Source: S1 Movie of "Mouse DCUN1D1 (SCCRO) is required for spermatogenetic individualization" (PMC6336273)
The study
The authors made mice with a gene-trap insertion inactivating DCUN1D1, a component of the E3 for neddylation (attachment of the small protein Nedd8 to cullins), and compared the testes and sperm of mice with and without the gene.

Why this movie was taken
It is the wild-type (DCUN1D1+/+) member of a pair of sperm films; the other film shows sperm from DCUN1D1-/- mice. The cauda epididymis was cut out and minced in a noncapacitating modified Whitten's medium, the sperm were left to disperse for 5 min at 37°C, and samples were kept in this medium at 37°C. They were filmed on a widefield inverted microscope with a Photocascade 512B camera. The picture is a single greyscale panel, with no fluorescent marker described for this film. The file has 401 frames of 640 by 480 pixels. The frame interval, total duration, magnification and scale are not stated, and no clock or scale bar is visible in the first and last frames.

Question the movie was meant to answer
How do sperm from the cauda epididymis of DCUN1D1+/+ mice move, if at all, and what do they look like?

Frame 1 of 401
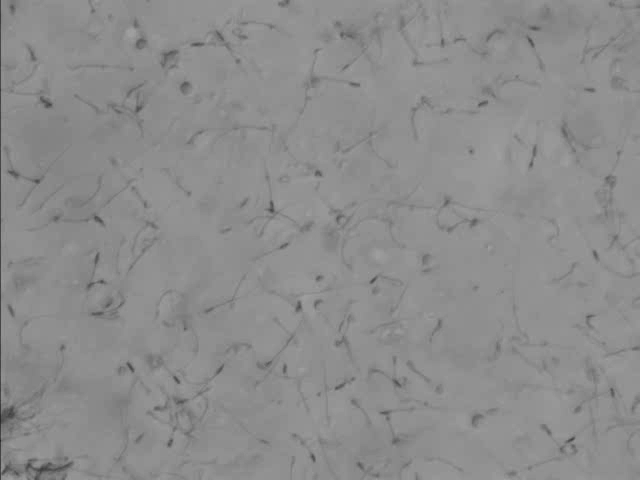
The system is a suspension of mature wild-type mouse sperm released from the cauda epididymis, where sperm are stored nearly quiescent. Each cell carries condensed DNA in a compact head and swims with a flagellum, made up of a mitochondria-wrapped midpiece and a long principal piece. Along the flagellum, dynein motors slide axonemal microtubules using ATP from glycolysis and respiration. In other work, dilution out of epididymal fluid starts the beat, while a noncapacitating medium generally keeps it below the vigorous, asymmetric whipping of hyperactivation. This film sets the baseline for sperm made with DCUN1D1, which promotes cullin neddylation and so the ubiquitin ligases that may shape sperm during their development.

Here the sperm have largely dispersed, and many show a dense head with a single long, thin tail. Some flagella are straight, others arc gently, and a few bend sharply; these could be beat phases or fixed bends, and one frame cannot separate them or show who is swimming. Several tails carry a dark node roughly two to four head lengths behind the head. These are probably retained cytoplasmic droplets near the end of the midpiece, since about 60-70% of mouse epididymal sperm carried droplets in other work (PMC3796460); some may instead be crossing cells. A tangle remains near one corner, probably incompletely dispersed sperm, and scattered round bodies are probably other cells or shed cytoplasm. Heads and tails blurred by focus cannot be judged for shape.

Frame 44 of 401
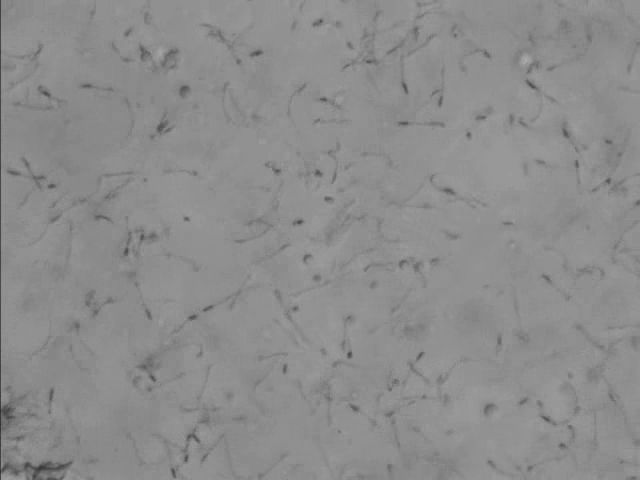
Many of these wild-type sperm are actively motile, so the dynein-driven flagellar beat is working in a large share of the population. Most cells have changed position or heading, and neighbours have gone different ways. Meanwhile, the corner tangle and a round body near the top have barely shifted. That argues against bulk flow and for self-propulsion. Loops, hooks and arcs reshape or disappear between sampled moments, which settles part of the earlier uncertainty: many bends are beat phases rather than fixed deformities.

Motility is not uniform. A few cells stay nearly in place, including one with an arched head region and some with faint, extended tails; they may be stuck to the glass, weakly motile or dead. Heads and tails also sharpen and fade, probably as cells roll or swim through the focal plane. Sampling is too sparse, with no timing given, to measure beat frequency or speed, or to separate ordinary activated swimming from hyperactivation.

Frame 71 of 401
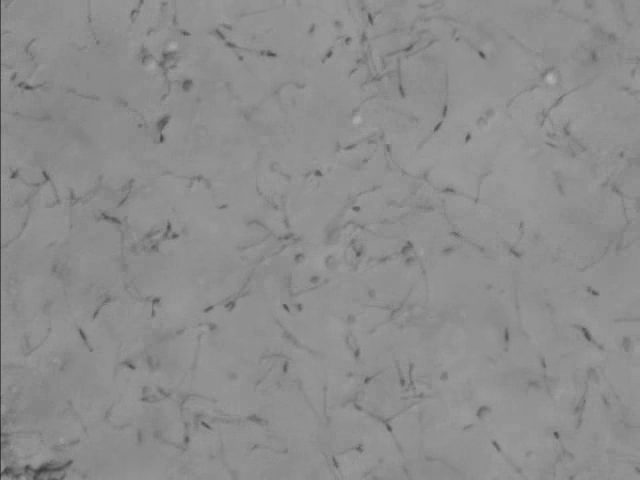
Wild-type sperm are still swimming, but the field now separates into cells that travel and cells that beat or rest in place. Many heads are replaced from one sampled moment to the next, and flagella pass through hooks and wide arcs. By contrast, one sperm near the corner tangle appears early, then only edges along and pivots slightly, and a pair of heads on overlapping tails hardly leaves its spot. Such holding could reflect adhesion of head or tail to glass, entanglement or weak beating, so lack of progress does not by itself show axonemal failure.

The earlier argument against flow needs qualifying: two bright round bodies drift slowly in roughly the same direction, while darker ones stay almost put, perhaps attached or at another depth. Slow flow, or stirring by sperm, is therefore possible, but it cannot explain the reshaping flagella and larger, divergent displacements. The lower, darker part of the tangle keeps its place, but the clump above it loosens and has nearly gone by the end of the interval, as its sperm swim free or the clump slides out of the field. No population-wide change in motility is evident.

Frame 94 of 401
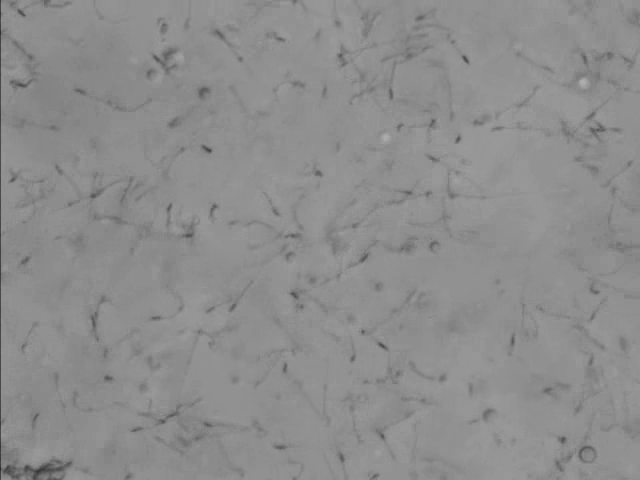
Wild-type sperm keep swimming at no obviously different level, and the split between travelling and held cells proves stable. Heads and tails around the lower cells are replaced at almost every sampled moment, so their axonemes are still driving displacement. The pair of heads on overlapping tails still holds its place. Nearby, an incoming sperm appears to draw up beside a hooked cell, after which the two overlap and stay put. Contact with another cell or the glass could thus probably halt progress without any failure of dynein.

The round bodies now weaken the idea of one uniform drift. A dark-rimmed body enters from the edge and moves opposite, along one axis, to the two bright ones, while the darker body near the top stays almost still and then shifts late. Stirring or pushing by nearby sperm, or currents differing with depth, would fit better. Neither can be separated here, nor can hyperactivation be judged.

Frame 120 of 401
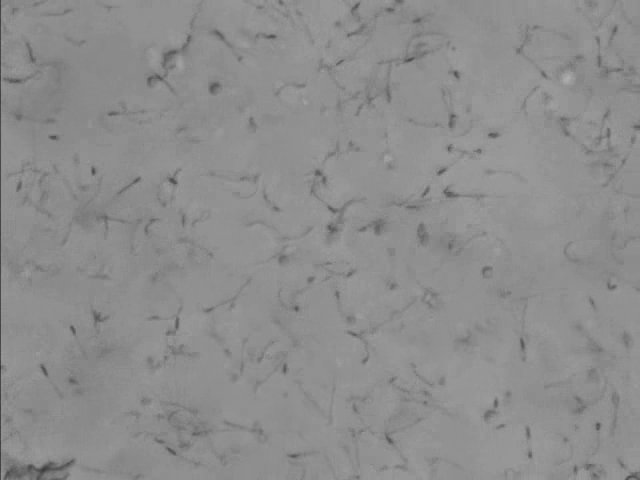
Wild-type sperm keep swimming with no clear population-wide change, and the cells near the centre show how arriving sperm gather around held ones. One straight-tailed cell keeps its place there. The bent, chevron-like outline that appears at its dark end is built by newcomers: one dark head slides in over about three head lengths and stops beside it, and a second sperm, curved below a fixed dark spot, swings its head across until it meets the same place. Adhesion, entanglement or simple crowding could hold them together. The outline therefore does not show that the held cell itself is bending. The swinging neighbour, with its far end nearly fixed, fits a sperm pivoting about a tether under its own weak beat, or pushed round by others. Around them, heads and hooked flagella are replaced at nearly every sampled moment, so travelling cells pass through without freeing the group.

The dark-rimmed body near the edge reverses the course described earlier and leaves at the corner. Another in mid-field, nearly steady at first, shifts a similar distance the same way, while the bright bodies move in other directions. That probably reflects changing local currents, perhaps sperm-driven and differing with depth, rather than one steady drift.

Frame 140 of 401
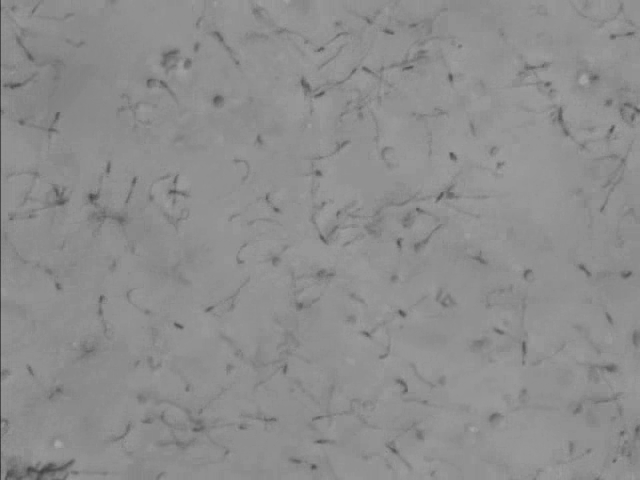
Among swimming wild-type sperm, one held cell now shows tethering by its tail rather than by the head. Near the centre, a dark spot stays put while the head of the curved sperm below it moves away, carrying the bent front of its flagellum along, and the tail between them draws out straight. Drag on a tail caught at an anchor point, with axonemal thrust pulling the head outward, would probably do this; passive stretching by neighbours or current is the alternative. To its right, the straight-tailed held cell keeps its place as other heads draw alongside and then move off.

Nearby, a bright round body holds position but turns into a dark-rimmed ring, as a change in depth would produce. The earlier bright and dark-rimmed classes may therefore be the same kind of body at different depths. Other round bodies still drift in different directions, and overall motility shows no clear change.

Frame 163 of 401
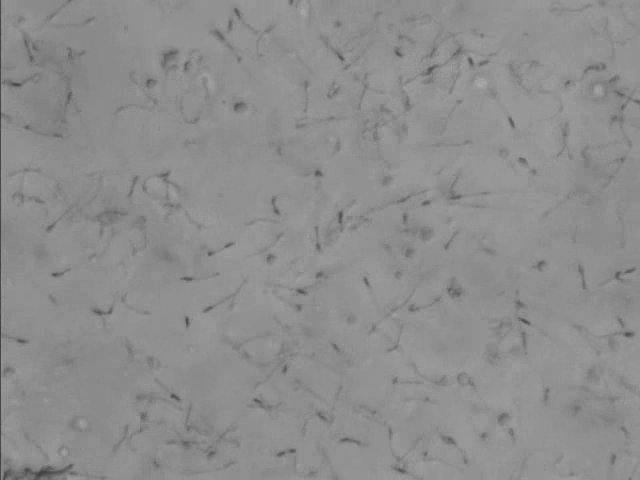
Wild-type sperm keep swimming at no visibly different level, and a shared drift now helps separate attached cells from suspended ones. Several round bodies at different places, including the dark one near the top and a bright one near the far edge, creep slowly the same way, away from the tangle's side. A cluster right of centre, the dark node above the central sperm and the tangle's base keep their places, so they are probably stuck to the glass rather than simply immotile. For this interval, slow bulk flow fits better than the disorderly stirring favoured earlier.

In the anchored cluster, long faint tails stay extended while the junction takes on slanted, hooked and straighter outlines. For the first part of the interval these come largely from other sperm, whose dark heads arrive at the junction, overlap it and leave. Once they have gone, a short straight segment remains beside the held heads and changes only slightly. Local axonemal bending is thus possible but not shown. Other heads and flagella around the cluster appear, change heading and leave between sampled moments, much faster than the bodies drift, so dynein-driven swimming still accounts for the larger displacements.

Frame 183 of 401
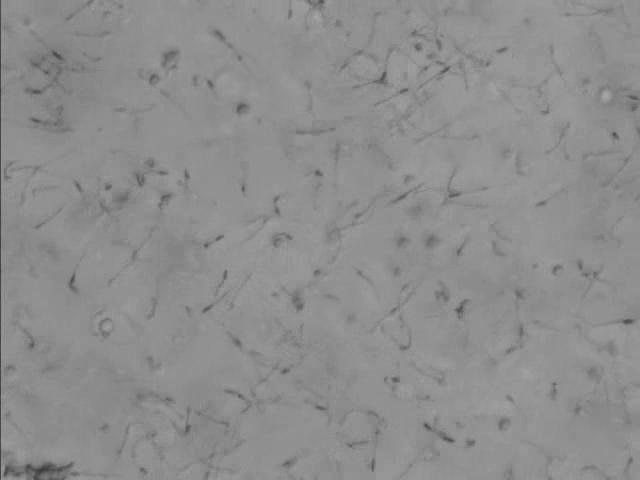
Among the swimming wild-type sperm, one cell below the anchored cluster now looks like a passive passenger. Its head and short visible tail creep steadily in the same general direction as a crescent-edged round body farther out and a bright one near the edge, with little change in bend or heading. It moves sideways rather than head-first and covers nearly the same distance as the round body, which argues against swimming. The cluster's junction keeps its place, so the sperm is probably loose in the fluid but weakly beating or immotile, a state distinct from tethering.

The body above the tangle behaves quite differently. It climbs about half a head length per frame, several times faster than the drifting bodies, along a different course, and it switches between a bright-centred ring and an open hook with a dark bead on its rim. Rolling of an asymmetric body fits this better than a sphere carried by current, and its speed suggests that a flagellum drives it, either its own or that of a sperm pushing it. No tail is yet clear, so it could be a sperm with a looped front or a separate round body.

Elsewhere, heads and hooked flagella are replaced at most sampled moments. Overall motility shows no clear change.

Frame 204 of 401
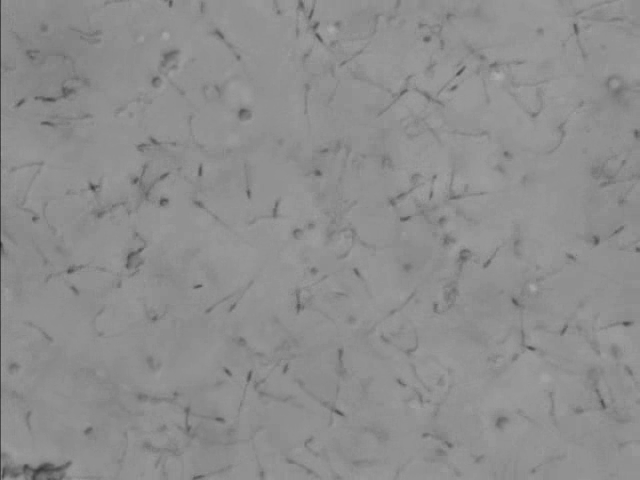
The wild-type sperm suspension now holds a ring-shaped body that looks flagellum-driven. It keeps climbing away from the tangle at about a third of a head length per frame, rolling between ring, hook and narrow dark profiles, and a thin tail-like strand shows behind it in several frames. Other sperm cross it and overlap it, so the strand could still belong to one of them. A sperm with a looped or coiled front fits, as does a round body pushed by a sperm.

Below the anchored cluster, two dark bodies come together and overlap. One then leaves in roughly the same direction as the ring, slowly at first and then faster, as a hooked or rounded form trailing a thin strand. The other, a fuzzy coiled body, stays near the meeting place, so it is not the end of that strand. The leaver again looks sperm-driven. Meanwhile, the passenger sperm creeps on along its former course, across theirs, so one uniform flow cannot explain all three.

At the cluster's fixed junction, a long tail arcs and a straight profile then returns, suggesting axonemal bending, unless a crossing cell contributes. Other heads and flagella are still replaced between sampled moments, without a clear population-wide change.

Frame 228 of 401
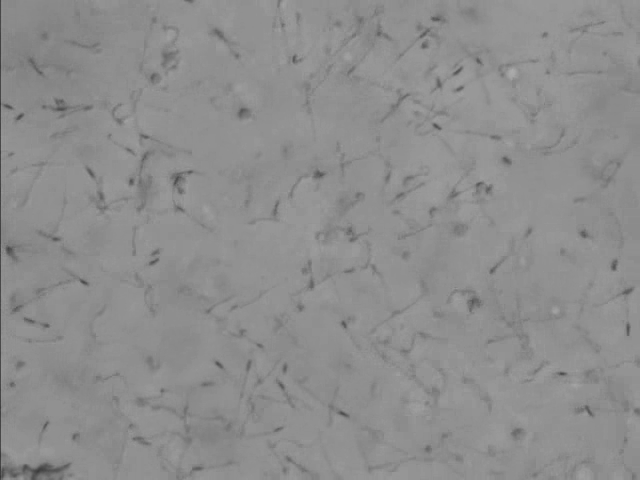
The curled body earlier read as possibly being pushed now looks more like one unit with its own flagellum, probably a sperm with a looped or coiled front region. It climbs steadily from the area above the tangle as a rounded, curled form with a tail-like strand trailing behind. The strand bends and straightens as it goes, and the body ends beside another sperm. Dynein-driven thrust from the trailing tail would explain this; a round body pushed by an attached cell remains possible.

That neighbour creeps a short way head-first, tail trailing, while bright round bodies farther off drift roughly the opposite way. Weak swimming therefore fits better than passive drift, though local currents may differ.

On the far side, the second coiled strand lies apart from any clear round body, so the two may have separated or only overlapped. Other wild-type sperm still change place and tail shape, while several held cells persist, with no clear population-wide change in motility.

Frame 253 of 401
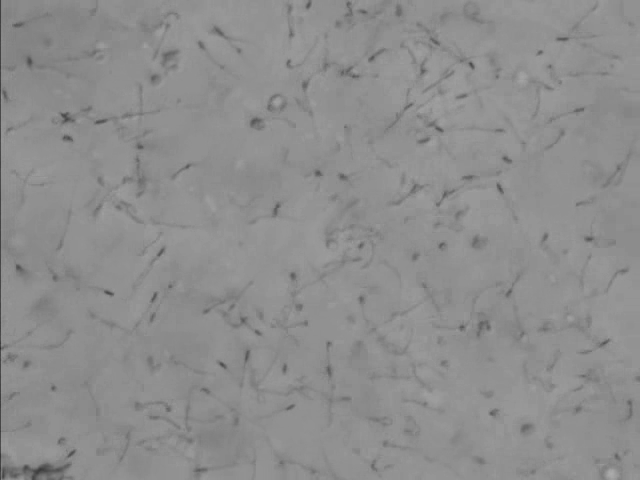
Wild-type sperm remain motile with no obvious population-wide change, and the curled cell now gives the clearest example of sustained travel. It leaves the sperm it overlapped, which stays behind, and moves away from the tangle as an open hook, then a closed ring, with a tail-like strand trailing at first. It meets the dark round body near the top, overlaps it and emerges beyond. Flagellar thrust on a looped front region would explain this; a round body pushed by a sperm remains possible, especially as it ends looking like the other dark-rimmed rings. The dark body, until then creeping sideways, shifts backward just as the curled form clears it, probably through contact or flagellar backwash.

Several round bodies on the far side drift together, and a straight-tailed sperm above the tangle creeps head-first by a similar amount, so it may be carried rather than swimming. Near the left-hand held cells, another sperm joins a junction and forms a cross that persists, consistent with sticking or entanglement.

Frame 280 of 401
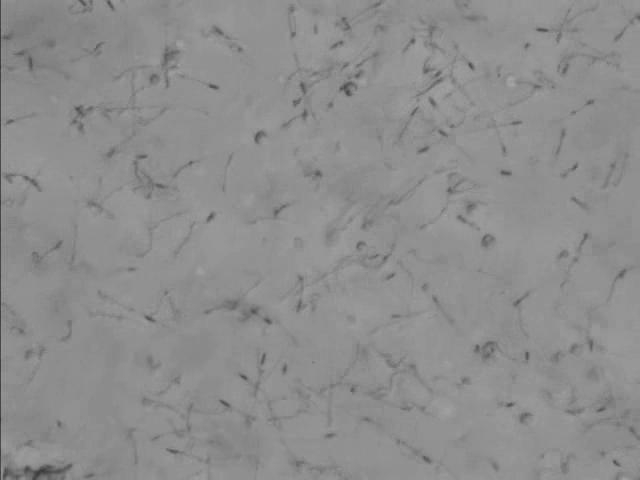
Wild-type sperm stay motile at no visibly different level. The curled cell turns off its earlier course and travels sideways toward the crowded sperm above the centre. It alternates between an open hook and a ring and is a dark-rimmed ring by the end, with the bead on its rim and a thin strand carrying its own dark node trailing behind. That combination makes its identity fairly secure despite the crowd and favours a single cell. Its turn fits a changing flagellar beat, but repeated contact with neighbouring sperm or rolling could also redirect it.

The dark body it left behind retreats, has a strand beside it for a while, then returns part of the way, so a passing sperm probably jostles it.

Near the centre, a held sperm standing across a long, faint flagellum keeps its dark end in place and tips from upright to about halfway over. The faint flagellum beneath does not move and probably belongs to another cell. The tilt is slow and in one direction, unlike a repeating beat, so the cell is probably pivoting about a tether, pushed by weak bending, neighbours or flow. In other work, mouse sperm tethered at the base of the head often rotate about the attachment (PMC4354980).

A pale round body nearby creeps one way and becomes dark-rimmed, while a bright one beyond the anchored cluster creeps the other. Local currents at different depths still fit better than uniform flow.

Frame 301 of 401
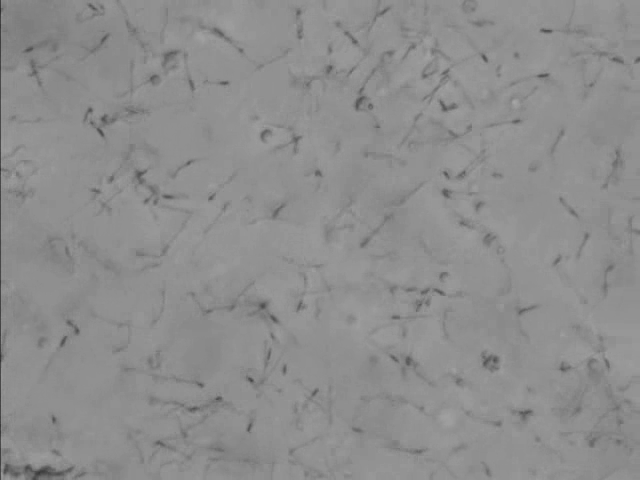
The wild-type sperm keep swimming without a visible population-wide change, but the ring taken for the curled cell has almost stopped. After its earlier travel it only creeps a short way among the crowded sperm. A strand with a dark node swings gradually from one side of it to the other, and a small round bead stays on its rim from early on. Ring and strand moving together supports a single unit, probably pivoting on a weak tether; a round body held by an attached sperm still fits, and thrust may continue without progress.

A smaller ring near the centre does travel, first slowly and then faster, passing a knot of several sperm heads. Flagellar pushing or jostling explains the uneven pace better than steady drift.

Close by, a sperm with a long, straight tail creeps head-first while neighbouring bodies hold still, suggesting weak beating, though local flow remains possible. Another ring is knocked aside as a sperm arrives and then largely returns, consistent with contact or flagellar backwash.

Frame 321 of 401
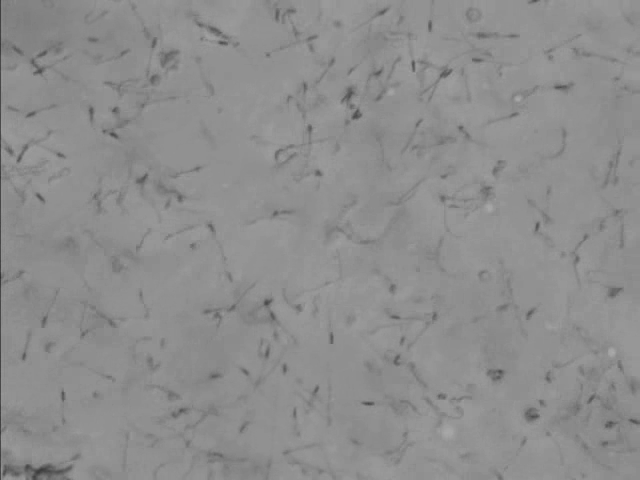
Wild-type sperm stay motile with no clear population-wide change, and the smaller ring that passed the knot of heads now looks like a pushed body rather than a swimmer. It moves away from the knot, then nearly stops by mid-interval as a pale ring with no visible tail. At this size viscosity allows no coasting, so a stop probably means that whatever drove it, a sperm or its flagellar wake, has ceased to act.

A darker round body above it gathers pace the opposite way to a slowly sinking granular body and ends among several flagella, again fitting local stirring better than uniform flow.

The curled cell among the crowded sperm is met head-on by another sperm, shifts aside by nearly two head lengths, and is then overlapped by a dark, bent head. It no longer reads as a ring, but its bead and the noded strand stay visible just below, so it is probably partly covered or turned edge-on rather than gone. Ring, bead and strand shifting together support a single unit without proving it.

Near the granular body, one held sperm's head tilts gradually in place, consistent with pivoting at a tether, while two heads arrive and pause nearby.

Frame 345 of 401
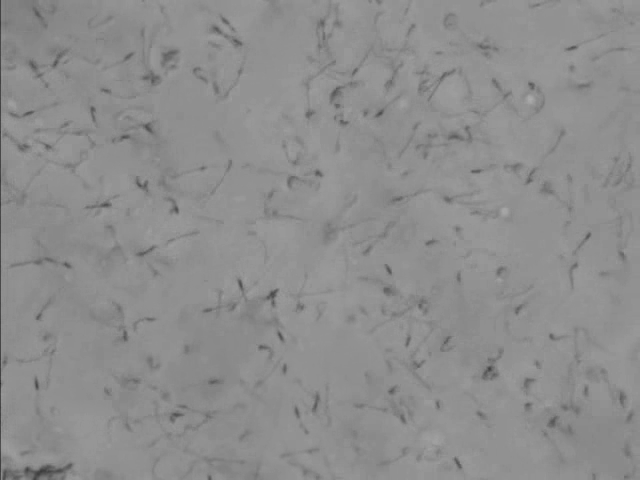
Wild-type sperm keep swimming without a clear population-wide change, and the curled cell among the crowded heads shows itself again. Its dark spots resolve into a hook, narrow into a slim ring that barely moves, then reopen as a hook. Repeated opening and closing fits a flexible or rolling sperm with a looped front better than a rigid round body, although overlapping neighbours could still mimic this.

Near the centre, a crescent-rimmed round body moves in with flagella of other sperm against it, and settles beside a fixed dark spot, with a short wavy strand between the two. Together they resemble a dark head with an arched tail, but the parts arrived separately. The body, without a tail of its own, was probably brought there by a sperm pressing on it or by flow, and it then only creeps.

Three bright bodies and a ring right of centre creep the same way by similar amounts, most clearly late in the interval. A flagellum curls around one of them, but the shared motion suggests current rather than pushing. The ring at the upper edge and a blurring bright body below go the opposite way, consistent with flow that differs by depth or place.

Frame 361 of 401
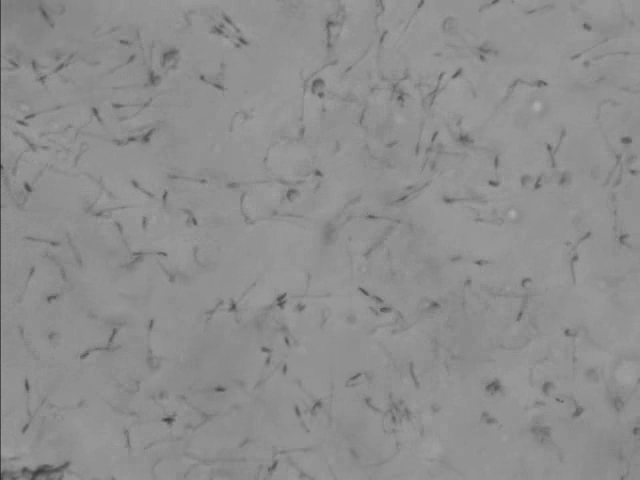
The wild-type sperm remain motile with no clear population-wide change, and travelling heads still come and go around held cells. The curled cell among the crowded heads closes from a hook into a dark-rimmed ring and creeps toward the neighbouring held sperm, with most of its movement late. The bead stays on its rim and a thin, straight strand ending in a dark node hangs from it throughout. A looped sperm still bending weakly would do this; a round body with an attached sperm is not excluded.

Near the centre, the crescent-rimmed round body leaves the fixed dark spot and drifts a short way off, carrying no visible tail. A faint, wide loop and a darker flagellum pass between the two late in the interval. They change place and shape quickly, so they probably belong to a visiting sperm, which may have nudged the body away.

Right of centre, a ring and two bright bodies creep outward while a large, strongly defocused body enters from that edge going inward, again fitting currents that differ with depth.

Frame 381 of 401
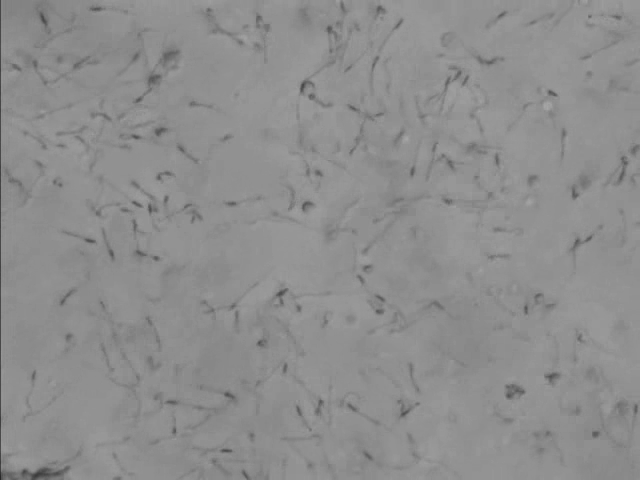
Wild-type sperm keep swimming with no clear population-wide change, and one held sperm now shows possible bending about a fixed end. At the anchored cluster, its dark head end keeps its place while the flagellum bows into an arc in some frames and lies straight in others. Active axonemal bending against an attached head would do this, though another flagellum lies just beneath and a crossing cell could mimic the arc. Two nearly parallel sperm just above stay held while heads and tails around them are replaced.

The curled cell among the crowded heads shifts slightly and ends as an open ring. Two strands now meet it: the thin one with a dark node still hangs from it, while a curved flagellum from another sperm reaches the bead. This fits a looped sperm, the bead perhaps being a cytoplasmic droplet, now touched by a neighbour.

The round body that left the fixed spot near the centre moves a little farther and slows. A curved sperm lies against or close beside it for much of the interval, so it was probably pushed. Below it, a pale body becomes dark-rimmed almost in place, again fitting a depth change.

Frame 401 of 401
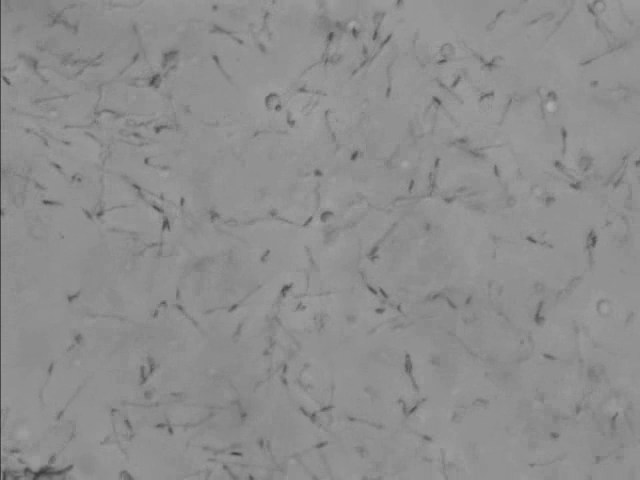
Wild-type sperm are still swimming at the film's end, with no visible population-wide loss of motility: travelling heads and flagella keep being replaced around held cells, including the straight-tailed cell near the centre and a V-shaped pair below it.

The curled cell leaves its crowded site and moves steadily away as a ring with the bead on its rim. A thick, dark-ended piece travels at the bead, swings from sideways to below and finally separates. For most of that time the thin strand hangs beside it, so the thick piece is probably part of a neighbouring sperm, and its loss does not count against the ring and thin strand being one cell. The neighbour may have helped push the ring. The thin strand becomes hard to see near the end, so whether the ring still has a tail is open.

The round body near the centre creeps on. A sperm beside it shifts the same way by a similar amount, with its bent flagellum against or close to the body and its head pointing back toward the straight-tailed held cell. It is therefore not swimming head-first after the body; the pair may be drifting together, or the beating bend may be nudging it. Hyperactivation still cannot be judged.

